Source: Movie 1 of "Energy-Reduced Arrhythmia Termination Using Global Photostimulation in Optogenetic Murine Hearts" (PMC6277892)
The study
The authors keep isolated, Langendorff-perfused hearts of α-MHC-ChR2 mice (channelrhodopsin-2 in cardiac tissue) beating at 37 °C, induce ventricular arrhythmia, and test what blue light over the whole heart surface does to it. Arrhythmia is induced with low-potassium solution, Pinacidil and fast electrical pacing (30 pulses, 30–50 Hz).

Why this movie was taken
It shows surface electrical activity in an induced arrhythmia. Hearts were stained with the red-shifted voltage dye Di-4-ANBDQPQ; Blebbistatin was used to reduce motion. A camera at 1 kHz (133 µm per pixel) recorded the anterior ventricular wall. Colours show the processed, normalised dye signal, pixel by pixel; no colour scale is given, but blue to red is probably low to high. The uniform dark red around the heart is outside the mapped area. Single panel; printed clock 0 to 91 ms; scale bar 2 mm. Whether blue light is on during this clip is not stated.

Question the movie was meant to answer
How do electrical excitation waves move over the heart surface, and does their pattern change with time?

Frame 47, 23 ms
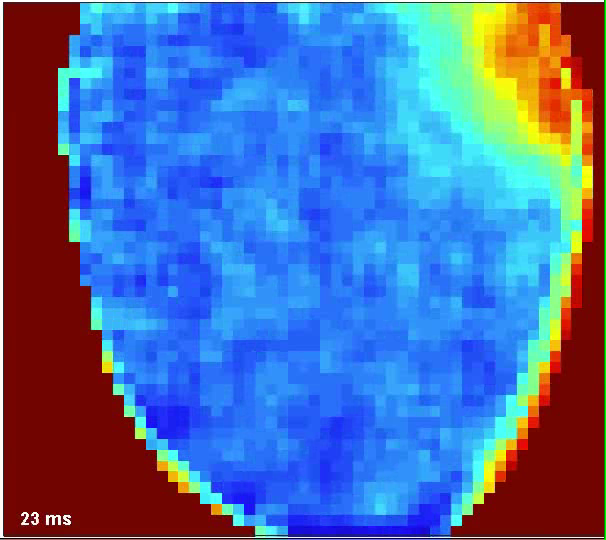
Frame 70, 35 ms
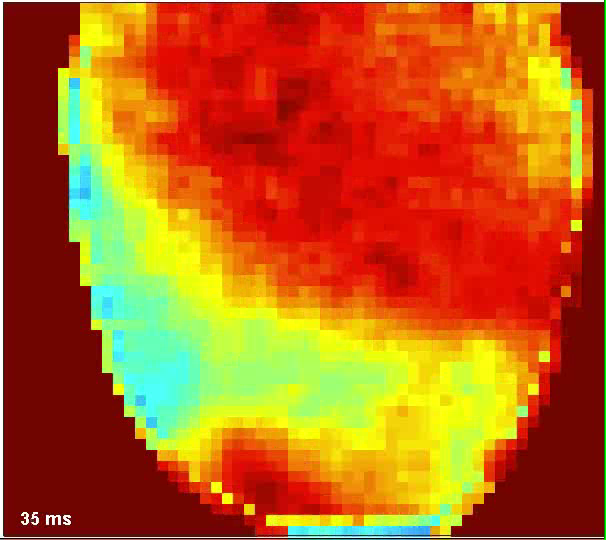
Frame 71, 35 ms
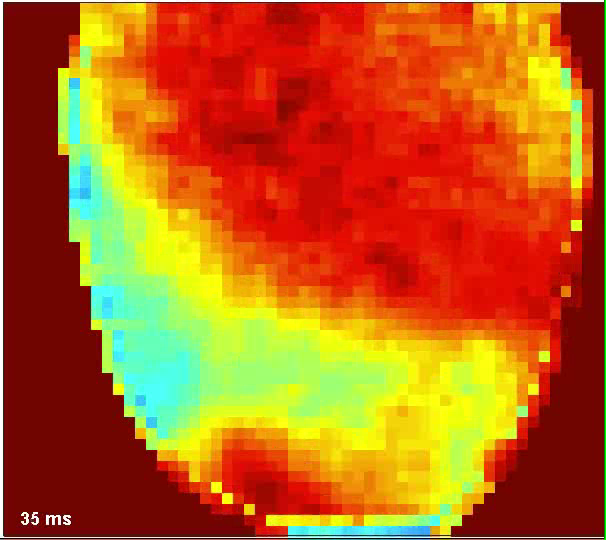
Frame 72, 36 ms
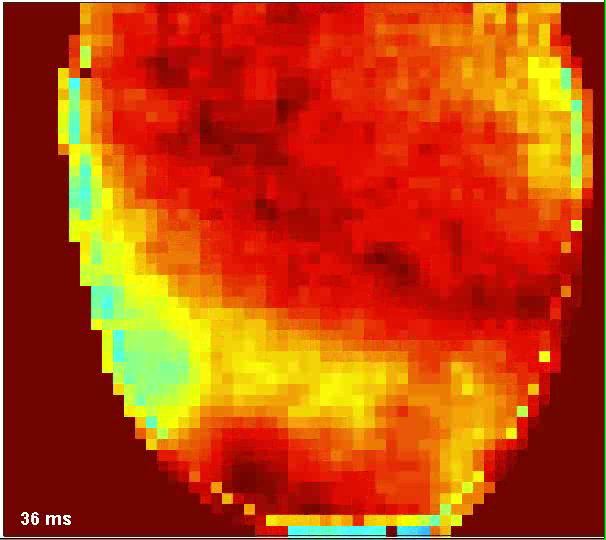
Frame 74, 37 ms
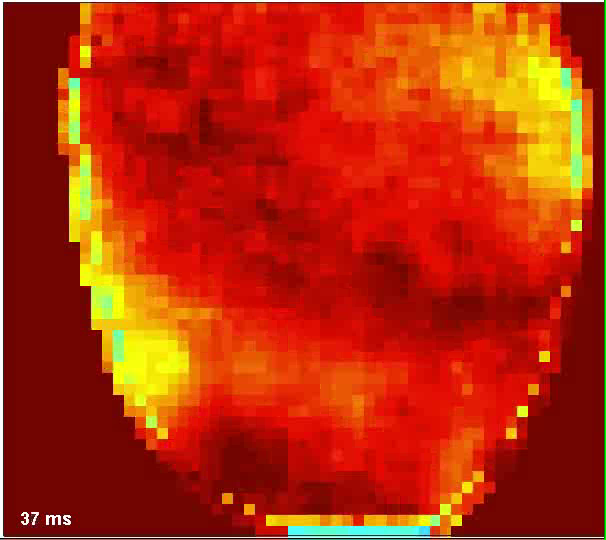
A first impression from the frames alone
Muscle that fires later stays depolarised for less time, so recovery is far more synchronous than activation. Seen: the basal margin fires at 16-17 ms and the last pocket is captured near 40 ms, yet by 46-48 ms almost the whole wall has fallen to similar intermediate levels. The earlier notes estimated widths at half height of about 26 ms at the basal margin and 15 ms at the apex and collision zone. Known: coupling current tends to lengthen action potentials near an origin and shorten them where waves end or collide. Inference: coupling may be compressing the recovery spread, leaving little voltage difference to restart a wave after the collision. An intrinsic base-to-apex difference in potassium current could give the same pattern.

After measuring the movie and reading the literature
Late-firing heart muscle stays on for less time
In the one colliding heartbeat of this mouse-heart clip, regions that the electrical wave reaches later stay switched on for less time, so the wall recovers more evenly than it fires; paced rat hearts are known to do this, but most other beats in the paper's movies do not clearly show it.

When a wave crosses heart muscle, each region depolarises and then recovers. If every cell kept its own timer, recovery would repeat the spread of firing. In this clip's one full beat it does not. The upper right margin fires near 18-21 ms and stays up for 25 ms; the last pocket fires after 36 ms and stays up for 13 ms. Recovery is tighter (SD 1.55 ms) than firing (3.83 ms) at half height. The direction holds for 8 of 8 thresholds, but the tightening ranges from 1.3 to 2.5 times. That is seen. It is a wall-wide trend: inside small regions, pixel-level recovery is no tighter than firing unless the maps are smoothed.

The decisive tests of cause are missing. Nobody can change the pacing site, the coupling or the filter in these files. The tests that could be run speak partly against generality. In Movie 2, recovery is tighter under both definitions in 1 of 7 beats, the colliding one, and barely so at a fixed level. In Movie 3 under light, it is tighter in 3 of 10 beats. When those three beats start at the lower left, the durations at apex and right base reverse in 2 of 3 at half height and 3 of 3 at a fixed level, with weak signals and light on. That only leans against a fixed regional difference.

Blur or a uniform shared signal would slow the upstroke or add a foot; neither is seen, though shared light confined to early sites is possible. Rest since the previous beat predicts the wrong sign.

Current flow between neighbours remains the most likely cause, at about 55%. Identical triangular model cells fired at the measured times give slopes of -0.38 to -0.76 with stronger coupling, but -0.13 to -0.20 with weaker coupling. This shows that it could suffice, not that it did.

The paper plots only activation for this movie; Figs 3, 5, 6 and the supplement text add no duration or recovery map. The biology is known: PMC3792354 reports the inverse relation, more uniform recovery, dependence on pacing site and a link to arrhythmia resistance in rat hearts. What is left is a single beat in a mouse arrhythmia, and a weak lead that collision strengthens the effect. The idea that even recovery stopped a new wave is untested.

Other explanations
1. Fixed regional ion-channel difference (about 15%). Against: in Movie 1 height adds nothing once AT is included (-0.01 ms per pixel), and late left-base sites are as short (14.7 ms) as the apex (15.0). Reversal test in Movie 3, three beats starting at lower left: apex v right base 26.1 v 24.6, 25.2 v 22.8, 23.7 v 25.7 ms at half height (2 of 3 in the reversed direction); 24.7 v 20.0, 23.3 v 16.1, 22.0 v 18.7 at fixed 0.45 (3 of 3), but the base amplitude is low, the left base is neither first nor last and often shortest at half height, and blue light is on. Suggestive only.
2. Beat-history effects, alternans or cardiac memory (about 15%). Simple restitution points the wrong way: APD falls as diastolic interval rises (r = -0.79) and adds nothing beyond AT. But one beat cannot exclude alternans, and in Movie 2 ordinary beats the last-firing apex is as long as or longer than the right base in 4 of 6 at half height.
3. Wall motion or a common late decay (about 10%); blebbistatin only 5 uM. Could align tails; the 80% level still gives -0.45.
4. Blur or shared light (<5%). Blur of 10-15 pixels would lengthen early rise from 3.5 to 6.1-6.8 ms; data 3.49. A uniform 0.33 mixture gives late sites a foot of +0.049; data -0.015. Against this rejection: adding the wall mean fits early traces well (rms 0.062 to 0.026), so non-uniform mixing at early sites only is not excluded.
5. Normalisation and palette: affect size, not sign, in 8 of 8 definitions.

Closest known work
PMC3792354 (opened at searched passages) is the nearest. Same: in whole rat hearts APD falls with AT (slope -1.03 +/- 0.59), RT is more uniform than APD, the pattern moves with the pacing site, simulated collisions shorten APD, and small hearts with triangular murine-like potentials show it most; it already suggests that this makes rat hearts more resistant to arrhythmia. Different: steady pacing in rat, not a colliding arrhythmia beat in a pinacidil, low-potassium ChR2 mouse heart. It cites Sampson and Henriquez 2005 (mouse simulation) and Cherry and Fenton 2011 (collision), which I did not open.
PMC5066272 (opened at searched terms only): ChR2 mouse optical mapping and defibrillation; only a reference matched.
Abstract openings only: PMC10196067, PMC7973016, PMC13725593, PMC3832584; related topics, not compared further.
What is left as new: one beat in a new setting.

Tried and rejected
Dropped: the apical -0.79 slope as evidence (APD contains -AT). Dropped: "repeats clearly in Movie 2", after fixed-level and RT/AT ratios. Movie 2's apparent noise at 500-930 ms is a decoder failure on dark blue; not used. Cable simulation with triangular pulses mostly failed. Sinus beats were not analysed because their activation spans only a few ms. A noisy lower-right zone was excluded in Movies 2 and 3, sampled at 2 and 3 ms. The 133 um pixel does not match the drawn scale bar (about 0.17 mm by eye), so speed is 0.34-0.43 mm/ms.

